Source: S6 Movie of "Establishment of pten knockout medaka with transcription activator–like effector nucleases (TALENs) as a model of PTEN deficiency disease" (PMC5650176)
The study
The authors use TALENs to mutate the two medaka PTEN genes, ptena and ptenb. PTEN antagonises PI3K-AKT signalling. They examine embryos lacking both genes (double knockout, dko) and test inhibitors of the pathway on them.

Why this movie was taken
It is part of the drug tests. It shows one animal of genotype ptena−/− ptenb−/− that had been exposed to 15 µM LY294002, a PI3K inhibitor, in fish water for 96 h beginning at 26 h post fertilization. Eggs in these tests were rubbed with sandpaper beforehand to partly remove the chorion. It is a single view in ordinary transmitted light, with no fluorescent marker described; colours are natural. The paper's readouts in such animals include the Cuvierian duct (a vessel on the yolk sac), blood cell flow, eye size and tail shape. The caption mentions an arrow, which is not visible in the first or last frame. Age at filming, frame interval and scale are not stated.

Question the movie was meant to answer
What do the body, the yolk-sac vessels and any blood movement look like in a dko animal after this treatment?

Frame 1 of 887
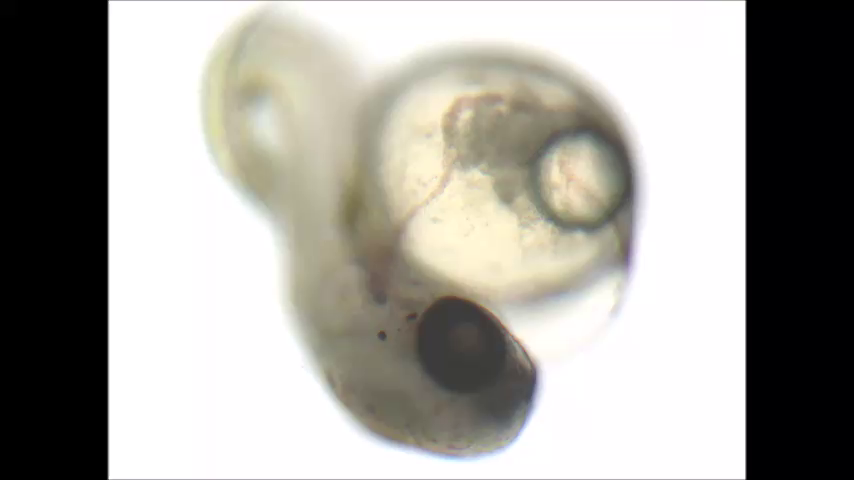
This is a medaka embryo lacking both PTEN genes, living off the yolk sac while its circulation forms. Normally the heart pumps blood through the body, and yolk-sac vessels, including the Cuvierian ducts, return it to the heart. PTEN is a lipid phosphatase that converts PIP3 back to PIP2, which restrains AKT. Without it, PI3K output should run unchecked, and LY294002 blocks PI3K itself. The test is whether lowering PIP3 production eases the vessel, blood-flow, eye and tail defects.

The animal has a heavily pigmented eye with a lens, so retinal pigment cells have matured, and a large yolk still holds its round oil droplet. The tail curls back on itself, though it lies out of focus and its shape is hard to judge. A narrow vessel, possibly a Cuvierian duct, runs across the yolk toward the area behind the head. Its faint haemoglobin tint suggests that red cells have formed and occupy at least part of it. It joins a wider tinted arc bordering a dark, irregular patch near the oil droplet, which could be pigment cells, altered yolk or stagnant blood. One frame cannot show whether blood moves or the heart beats; later frames must settle that.

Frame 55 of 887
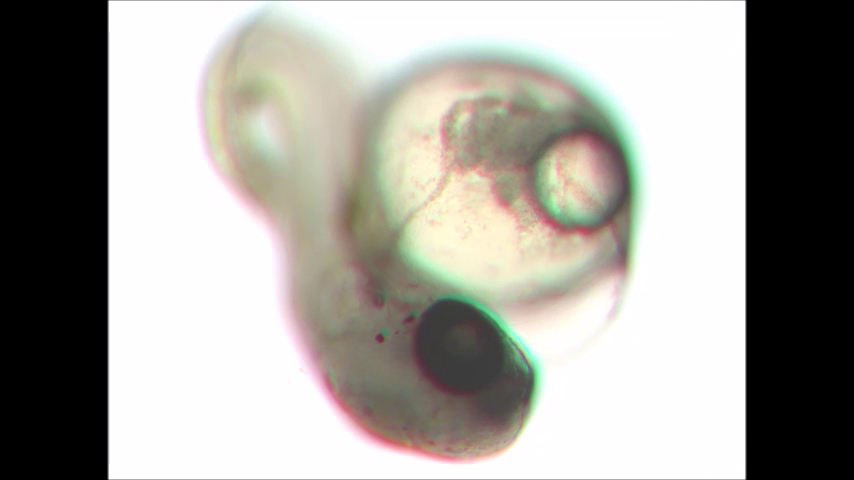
The embryo keeps the same posture and vessel layout, with no body-muscle contraction, and its yolk blood is barely moving if it moves at all. The eye, head pigment spots, yolk and tail are displaced together in the last frame, so the whole animal or dish moved. Because the camera appears to record its colours one after another, that jolt makes the colour fringes, and the vessel's weaker blood tint cannot be read as red cells leaving.

The narrow channel leads from behind the head to the tinted arc, and its contents look granular, as packed red cells would. Measured against the fixed yolk specks, those grains edge away from the head by only about a hundredth of an eye diameter, too small a step to prove flow. Thin, forked tinted lines also cross the oil droplet; they are probably yolk-surface vessels seen over or through it, which would extend the network beyond this channel. The dark patch keeps its outline, arguing against rapid filling or draining of a blood pool, although stagnant blood would also stay put.

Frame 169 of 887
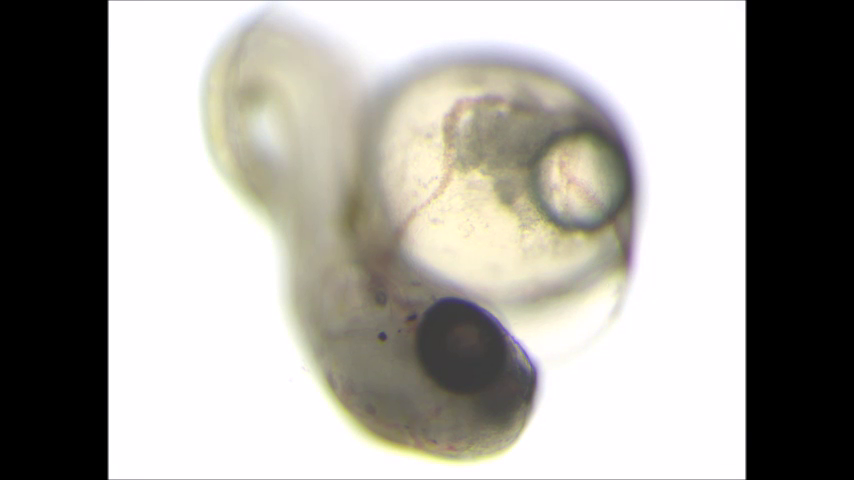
The embryo moves blood very slowly through its yolk vessels. Once the displacement of the whole animal is discounted, grains in the narrow channel creep away from the head toward the arc, by about a hundredth of an eye diameter over this interval, while yolk specks and the edge of the dark patch stay fixed. The contents of a vessel over the oil droplet creep at a similar slow pace. Packed red cells sliding along a vessel would do this. Flow from behind the head outward over the yolk is also the direction expected of a Cuvierian duct, since medaka yolk veins link the embryo's own veins to the heart (PMC6603046).

With the colour fringes reduced, the haemoglobin tint is clear again, so its earlier fading was not a loss of red cells. The dark patch lacks that tint, and its ragged, grainy edge does not drift. This weakens the stagnant-blood reading and makes altered yolk or pigment cells more likely, though thick yolk could mask a tint. The trunk and curled tail show no contraction of their own, and a heartbeat cannot yet be identified.

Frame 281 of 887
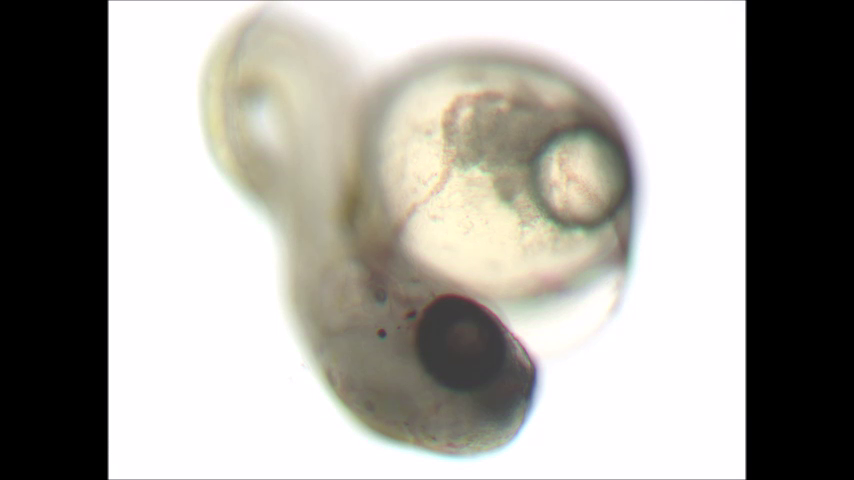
The embryo keeps its blood creeping through the yolk vessels, and somewhat faster than before. Grains in the narrow channel move on toward the arc by roughly three hundredths of an eye diameter over this interval, while fixed yolk specks and the dark patch's edge stay in place. Grains in the arc and in a vessel over the oil droplet advance too, so the drift runs through a network and is not confined to one segment. The patch keeps its ragged outline, as altered yolk or settled pigment cells would.

A clear, thin-walled bulge lies between the yolk and the snout. It may be an enlarged pericardial cavity, as fluid gathers there in many fish embryos with poor circulation, or a clear part of the yolk sac. A tinted streak on its yolk-side margin in the latest frame changes more than displacement of the animal predicts, and more than nearby, sharper edges do. It is probably blood in a beating heart stretched along that margin, because the camera's colours are taken at different moments and a beating wall would be caught in different positions. Defocus at a tilted edge remains possible. The trunk and tail do not contract.

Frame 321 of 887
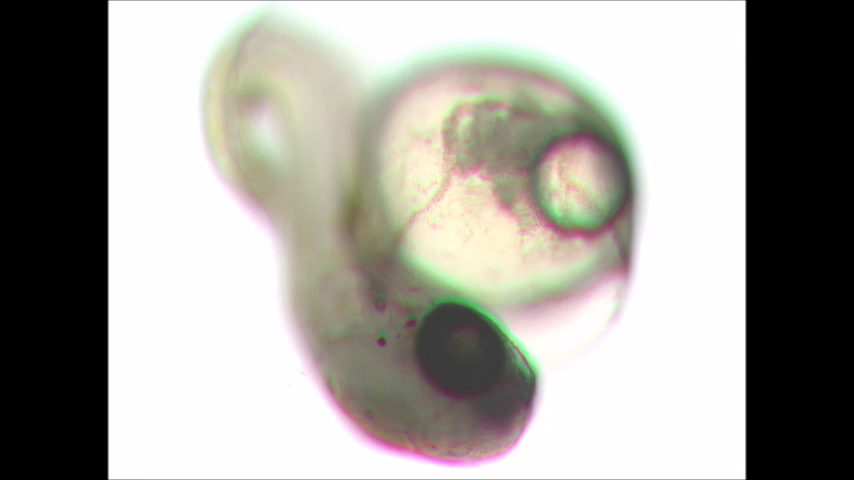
The embryo keeps its posture while blood goes on creeping from the head end of the narrow channel toward the arc. The step is only about a hundredth of an eye diameter in this short interval, but it continues the earlier drift in the same direction. The eye, head pigment spots, yolk, oil droplet and tail are displaced together between colour exposures by about a tenth of an eye diameter. A rigid shift of this kind fits a moved animal or dish, not a muscle twitch, which would bend the trunk or tail.

The channel, the arc and the forked vessels across the droplet keep their course and width, and no pool of blood appears beside them, so the vessel walls seem to be holding their contents.

The streak on the yolk-side margin of the clear bulge changes hue along with the general fringing. In this interval alone that could be the jolt, so it neither strengthens nor removes the case for a beating heart there.

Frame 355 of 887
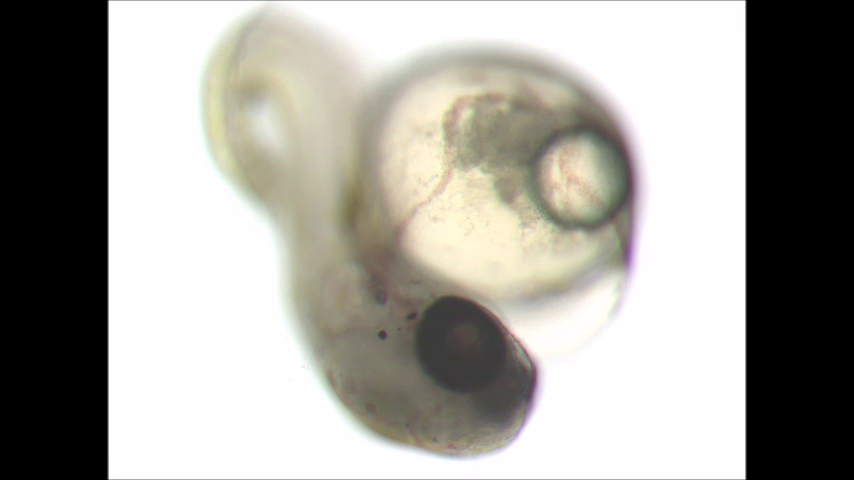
The embryo's blood continues its slow creep: grains in the narrow channel move a further hundredth or so of an eye diameter toward the arc, while the dark patch and yolk specks hold still. The eye, head pigment spots, yolk and tail shift together, again fitting displacement of the whole animal, and neither trunk nor tail bends.

With the colour fringes nearly gone, the haemoglobin tint is easier to trust. Red cells tint the narrow channel, the arc and the forked vessels across the oil droplet. The channel begins at a faintly tinted area behind the head, where a Cuvierian duct would be expected to receive blood from the body's veins before carrying it over the yolk to the heart. The creep away from the head agrees with that route. The dark patch remains grey-brown beside the tinted arc, again favouring pigment cells or altered yolk over pooled blood.

The margin between yolk and clear bulge now looks grey where it was tinted. A beating heart that fills and empties there would look different from one exposure to the next, but the easing of the fringes would also remove some tint, so this change alone does not decide it.

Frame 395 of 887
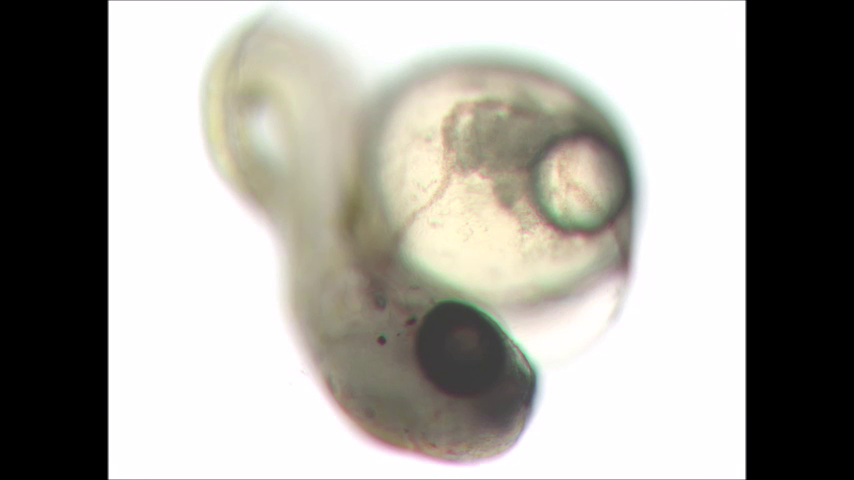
The embryo's blood keeps creeping along the narrow channel toward the arc, about one to two hundredths of an eye diameter in this interval and in the same direction as before. Small specks on the yolk beside the channel keep their spacing from one another while the grains inside it slide past them, so the specks are fixed pigment or yolk granules and the grains are probably packed red cells.

Head, eye, yolk and tail shift together by the end, as expected if the whole animal is displaced, and neither trunk nor curled tail bends. Red cells still tint the channel, the arc and the forked vessels across the oil droplet. The channel looks paler in the last frame, but colour fringes have returned there, so this is not evidence of blood draining away.

The vessels therefore carry blood after LY294002, but at a crawl. No heartbeat can be picked out in this interval, so what pushes the blood is not shown here.

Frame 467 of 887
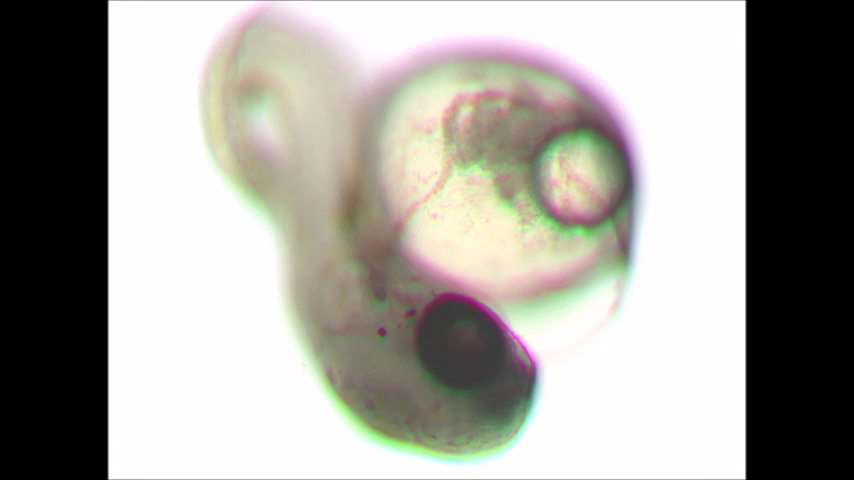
The embryo passes blood along its narrow channel slightly faster here: the grains advance by about three hundredths of an eye diameter toward the arc, still a crawl. Nearby granules stay fixed once the animal's displacement is removed. By the end, the eye, head pigment spots, yolk, droplet and tail have shifted together, so no muscle twitch is needed to explain it.

Midway, when colour fringes were weak, red cells tinted the channel, the arc and the forked vessels across the oil droplet as before, confirming that the channel's earlier pallor was not drainage. The tint of the vessels and yolk margin strengthens in the latest frame as strong fringes return, so it does not show fresh filling or bleeding.

One spot on the margin between yolk and clear bulge darkens for a few exposures near the end, beyond what the displacement predicts. That is how a stretched heart tube filling with blood would look, though a jolt this large makes the reading tentative.

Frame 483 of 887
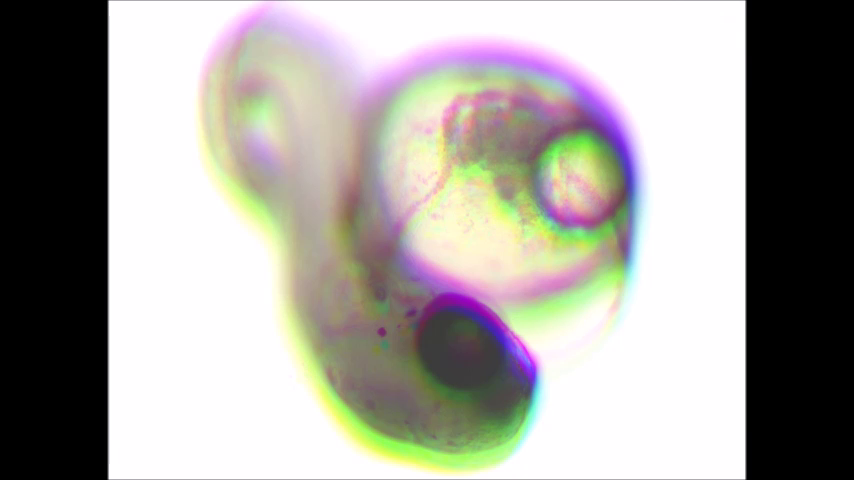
The embryo is jolted as a whole in the latest frame, with no sign that its own muscles did it. The strong colour fringes are the jolt itself: the colours are recorded at different moments, and between them the eye, yolk and curled tail all move the same way by about a fifth of an eye diameter. A twitch would bend the trunk or swing the tail relative to the yolk. The changed tint of the yolk vessels therefore does not report a change in their blood.

The narrow channel keeps its course toward the arc, and the forked vessels still cross the oil droplet. At the slow creep seen before, red cells would advance by less than a hundredth of an eye diameter in so few frames, which the jolt hides. This interval therefore says nothing new about flow, and no heartbeat can be read through the fringes.

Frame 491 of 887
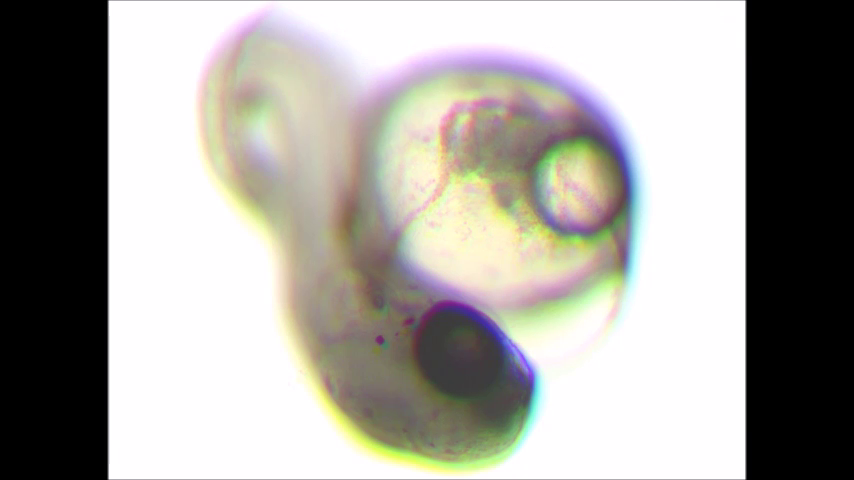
The embryo is carried a short way as a unit, with no sign that its own muscles moved it. The eye, head pigment spots, yolk vessels and oil droplet all shift in the same direction by similar amounts, and the body axis and curled tail keep their bend. A twitch should instead flex the trunk or swing the tail relative to the yolk.

As the colour fringes weaken in part, the narrow channel, the arc and the forked vessels across the oil droplet look closer to their earlier tint, so the odd hues in the previous view were not a change in the blood. The thinner dark rim on the eye has the same cause and does not mean retinal pigment was lost.

The channel keeps its width and course. Its grains cannot be followed through the shift, and the slow creep seen earlier would be too small to detect in so few frames, so this interval adds nothing about flow. No heartbeat can be identified.

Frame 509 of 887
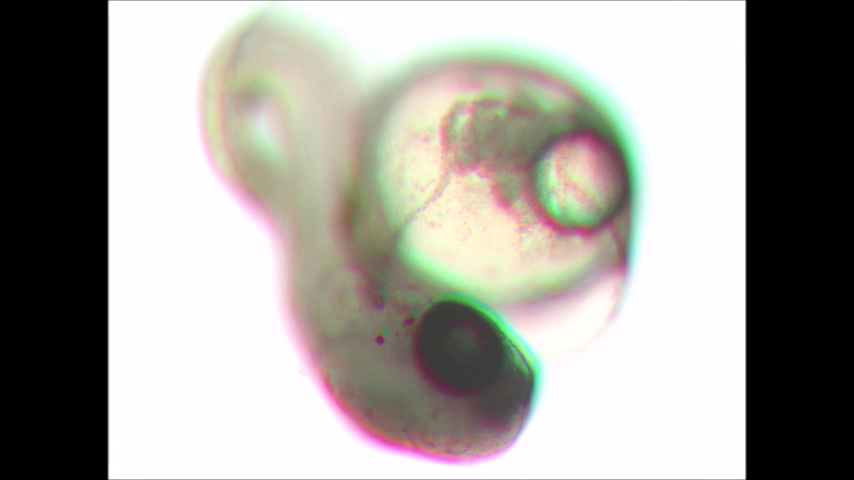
The embryo is still being jolted as a whole: between colour exposures it moves by nearly a fifth of an eye diameter, with the eye, yolk and curled tail moving together. The tail keeps its bend and the yolk specks keep their spacing, so no muscle twitch is needed.

The narrow channel, the arc and the forked vessels keep their course and width. The grains in the channel cannot be followed through a jolt this large, and slow creep would cover too little ground here to show, so the interval does not test whether blood is moving.

The new tinted rim along the dark patch and oil droplet is a colour fringe that also appears on the body outline, so it is not bleeding. A thin line runs along the yolk margin from the oil droplet to the clear bulge. It could be a vein heading for the heart, since medaka yolk veins converge there, or a membrane fold. No heartbeat is readable at its end.

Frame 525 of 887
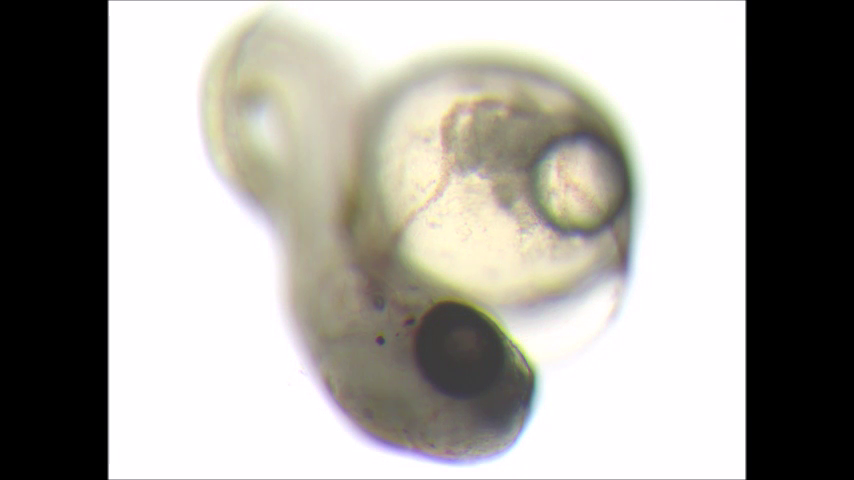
The embryo settles after the jolts, with its yolk vessels still filled and neither trunk nor curled tail bending. With the colour fringes much weaker, the tinted rim around the dark patch and oil droplet is gone, confirming that it was not bleeding. Red cells still tint the narrow channel, the arc and the forked vessels across the droplet, while the patch itself is grey-brown, again favouring pigment cells or altered yolk over pooled blood.

The thin line from the oil droplet toward the clear bulge has a brownish tint where it meets the bulge. That could be blood in a vein, though the yolk edge is dark there and could colour it.

The grains in the channel are in a different arrangement from that before the jolts, consistent with continued slow creep toward the arc. This short interval is too brief to measure the step, and no heartbeat is identifiable in it.

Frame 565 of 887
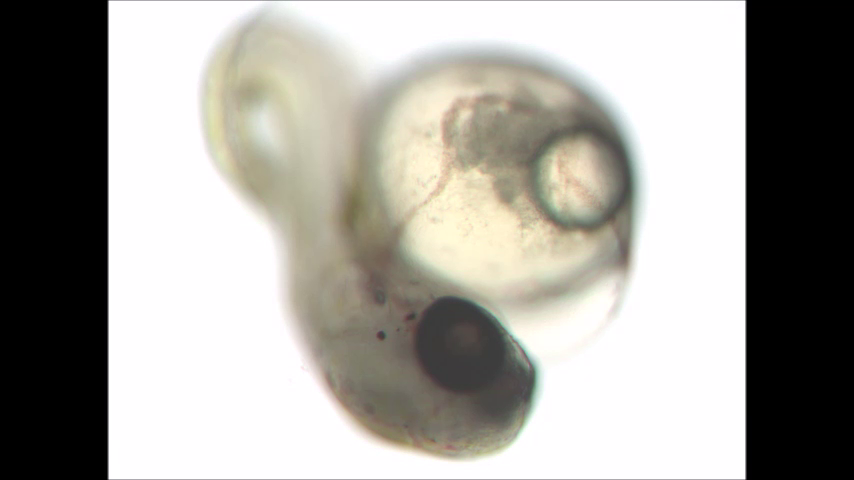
The embryo again shows blood creeping along its yolk vessels: grains in the narrow channel move about a hundredth of an eye diameter toward the arc, while the dark patch's edge and the yolk specks stay fixed. The eye, head pigment spots, yolk, oil droplet and tail shift together by similar amounts, so simple displacement explains the movement and no muscle activity is needed.

With colour fringes weak again at the end, red cells still tint the channel, the arc and the forked vessels across the droplet, and the channel keeps its width. The line running from the droplet toward the clear bulge keeps a dull brownish tint as the fringes change, which is weak support for a vein carrying blood toward that margin. A heartbeat there cannot be picked out in this interval.

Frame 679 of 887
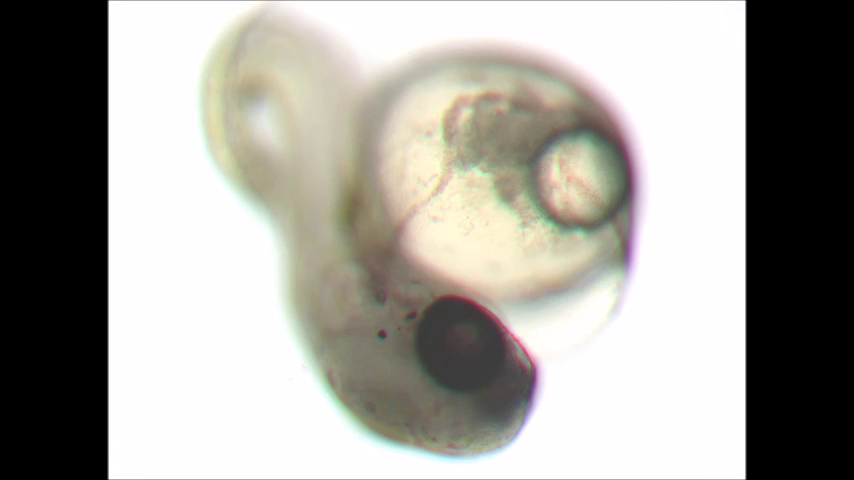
The embryo keeps blood flowing, very slowly, through this longer interval. Grains in the narrow channel advance by about two to four hundredths of an eye diameter toward the arc, and grains in the arc and in a vessel over the oil droplet creep onward too. The droplet vessel's contents move toward the clear bulge, where yolk veins would be expected to reach the heart. Fixed yolk specks and the dark patch's edge do not drift. Red cells tint all these vessels apart from a passing surge of colour fringes.

The line from the droplet toward the clear bulge now looks grey-green, so its tint varies with the fringes, but marks along it also creep toward the bulge, which favours a vein. A spot on the margin between yolk and bulge darkens for a few exposures midway and then recovers, more than the small displacement of the animal predicts. This is probably the heart filling, although its chambers are too blurred to outline. Neither the trunk nor the curled tail moves on its own.

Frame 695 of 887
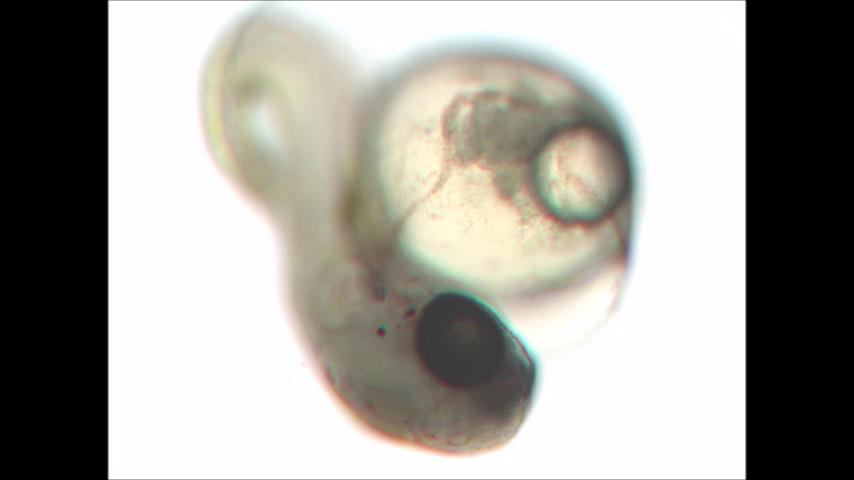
The embryo is displaced as a whole by the end: the eye, head pigment spots, dark patch, oil droplet and curled tail all shift the same way by similar amounts. The trunk and tail keep their bend, so no muscle twitch is needed.

The narrow channel still leads into the arc with its width unchanged, and the forked vessels persist across the oil droplet. Colour fringes strengthen and then reverse sides, so the channel's duller look at its head end does not report a loss of red cells. The line from the droplet toward the clear bulge changes tint with them.

At the creep seen so far, red cells would move less than a hundredth of an eye diameter in so few frames, too little to see through the shift. The interval therefore leaves the picture of very slow flow unchanged, and no heartbeat is readable in it.

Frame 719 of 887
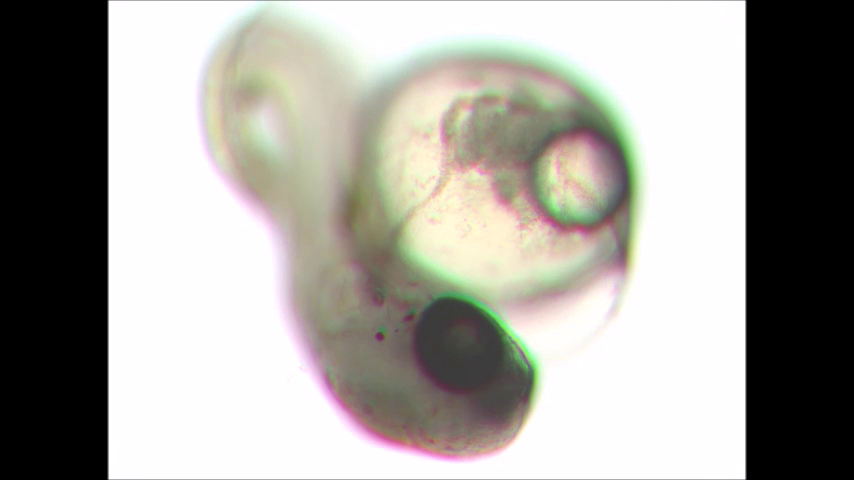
The embryo shows no clear change in posture, and its yolk vessels stay filled while the trunk and curled tail keep their bend. The eye, head pigment spots, oil droplet and tail make one small shift together, so the whole animal was probably displaced, with no muscle twitch needed.

That shift coincides with a surge of colour fringes, so the more strongly tinted borders of the arc, dark patch and oil droplet do not report bleeding or fresh filling. The narrow channel keeps its course into the arc at constant width, and the forked vessels still cross the droplet. Red cells creeping as slowly as before would advance only about a hundredth of an eye diameter here, so their apparent stillness from view to view is not stasis. No heartbeat can be picked out in so short an interval.

